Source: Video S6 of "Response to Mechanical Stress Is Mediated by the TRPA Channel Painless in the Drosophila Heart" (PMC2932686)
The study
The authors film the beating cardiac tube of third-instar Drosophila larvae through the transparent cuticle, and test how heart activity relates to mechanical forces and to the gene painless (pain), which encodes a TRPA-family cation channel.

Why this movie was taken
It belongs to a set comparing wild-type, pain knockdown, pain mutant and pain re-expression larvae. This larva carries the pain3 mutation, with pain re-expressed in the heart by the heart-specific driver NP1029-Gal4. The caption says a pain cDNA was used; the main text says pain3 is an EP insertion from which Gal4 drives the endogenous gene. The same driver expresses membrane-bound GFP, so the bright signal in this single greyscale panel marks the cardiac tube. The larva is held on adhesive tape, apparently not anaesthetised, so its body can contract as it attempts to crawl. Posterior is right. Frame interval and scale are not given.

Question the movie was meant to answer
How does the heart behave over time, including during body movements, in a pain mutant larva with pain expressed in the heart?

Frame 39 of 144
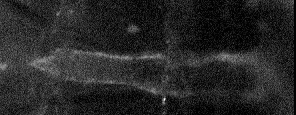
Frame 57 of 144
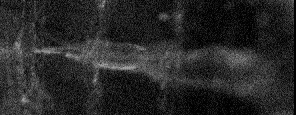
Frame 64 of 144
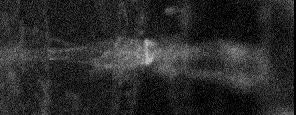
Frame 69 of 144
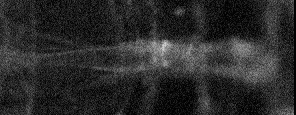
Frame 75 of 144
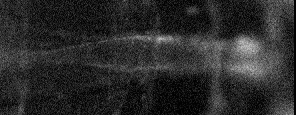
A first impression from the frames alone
Local shortening in front of the fold tracks the start and end of the pause; local over-stretch does not stop the beat. Frames: the gap between the labelled body and the fold acts as a rough strain gauge. It falls by about a quarter to a third as the last beats slow (frames 39-45), is less than half its starting value at frames 57-66, and is still short at frame 78. It re-lengthens quickly over frames 78-86, when beating returns (about frame 84), then exceeds its starting value through frames 86-111 while the heart beats regularly. The chamber is still compressed at restart, so it follows the pause less well than this gap does. Inference: the heart may be stopped by shortening of a particular stretch and not by stretch or general compression, and rapid re-lengthening may permit or trigger restart. This is one event, and the body may lie at a different depth from the fold.

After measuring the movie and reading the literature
Larval heart pauses as local shortening wave passes
In what looks like one fly larva filmed twice, the heart stopped as a body contraction wave shortened the segment around its middle, and in all three restarts seen it beat again while the segment behind was still squeezed; what causes the stop and the restart was not tested.

What cannot be settled comes first: body-wall marks in probably one larva cannot show whether shortening, its speed, pressure or timing stops the heart. No imposed-stretch test was possible, and no second animal could be measured the same way.

What is seen is clear. A contraction wave travels from front to rear. The heart beats about every five frames, last at frame 48, stays relaxed for 37 frames and restarts at 84-85. The first reader's gauge, from an oval body to the rear fold, behaves largely as described: 30-50% shorter at the last beat, nearly closed at 57-60, still short at 78, recovering by 86. In Video S1 the same gap gives the same order of events, making two stops and three restarts in all.

Three parts of the reading fail or weaken. The 'over-stretch' depends on which row of the tilted fold is used and is absent on the lower row. The segment in front of the fold has largely recovered at restart, so it tracks the pause as well as the gap does; it is the segment behind that is still about half length, in 3 of 3 restarts, though near full length at 2 of 2 stops. And no single length or rate marks the switch across events, although within S1 a threshold with hysteresis is not excluded.

The best account is the paper's: a Painless-dependent diastolic pause during the wave, ending on relaxation. New here is only that the pause ends while the rearmost segment is still shortened. The pain-deficient larvae in S4 and S5 beat through a wave whose strain I did not measure.

An unexpected point limits genotype claims. S1 is labelled wild type and this movie pain3 rescue, yet they appear to show the same individual: oval body, faint lateral spots, paired dots beside the thread, dark oblique line and lower-left streak correspond. Beside the heart, 11 of 16 patches beat a mirrored-image null in each of two comparisons; the same-animal controls gave 13 of 16 (S1 with itself) and 7 of 16 (this movie with itself). I had no different-animal control at this scale, and stereotyped anatomy could raise scores, so this is strong resemblance, not proof. Frames are not identical. A labelling or file mix-up is possible, and the correction I could not open may address it. S1 is therefore not counted as independent.

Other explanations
1. Coincidence of wave phase: any mark crossed in mid-pause looks like a gauge. For: whole-segment length fits as well. Against: rear segment times differently, 3 of 3 restarts. About 40% as to why this gap fits; compatible with the main account.
2. Re-lengthening triggers restart. For: recovery under way or done at 3 of 3 restarts. Against: amount (25-37 px upper row) and rate (0.7-2.6 px/frame) differ, and in S1 wave 1 the fast phase (1.6 at frame 24) came 8 frames before the beat. About 20%.
3. Timed pause of set length. For: 37 and about 36 frames. Against: only two full pauses in probably one animal; the paper gives 2-3.5 s; a partial beat at S1 276 and a clear one at 284 make the second length uncertain. About 25%.
4. Tilt, projection or depth artefact. For: rows disagree, gap reaches -3 px in S1, body moves vertically about 20 px. Explains the overstretch (about 70%), not the main shortening (under 5%).
5. Beats hidden by defocus. Against: walls visible and smooth in frames 49-84, though bright and blurred around 63-73. About 3%.

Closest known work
PMC2932686 (source, opened): nearest known. Same pause during the shortening wave, restart on relaxation, arrest by local A6 pressure. What is left as new: only that the segment behind the fold is still about half length at 3 of 3 restarts (probably one animal).
PMC9515499 (opened in passages): hypotonic or negative-pressure stress lengthens diastole or arrests fly hearts, with arrest commoner without Piezo; no crawling wave or segment length.
PMC6572865 and PMC4637366 (abstracts only): travelling waves in both directions, not the heart.
Six topic searches found no paper relating larval heart pauses to segment length; open-access abstracts only.

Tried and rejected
- Overstretch while beating as proof that stretch does not stop the heart: depends on the fold row used; rejected.
- 'Chamber still compressed at restart': rejected for the segment in front of the fold, true for the one behind.
- My own earlier claim that S1 rules out any gap threshold: withdrawn. Across the two movies it argues against one fixed value; within S1 it does not.
- My own earlier wording that S4 and S5 waves are 'comparable': only that a front-to-back wave with converging landmarks passes; size not measured.
- S6 as a frame copy of S1: rejected; best match 0.44-0.57 against 0.71-0.84 for adjacent frames.
- Landmark tracking in S3: no matching marks.
- A check gave no output, replaced by checks. Upper-row anterior fold track jumped lines, not used.

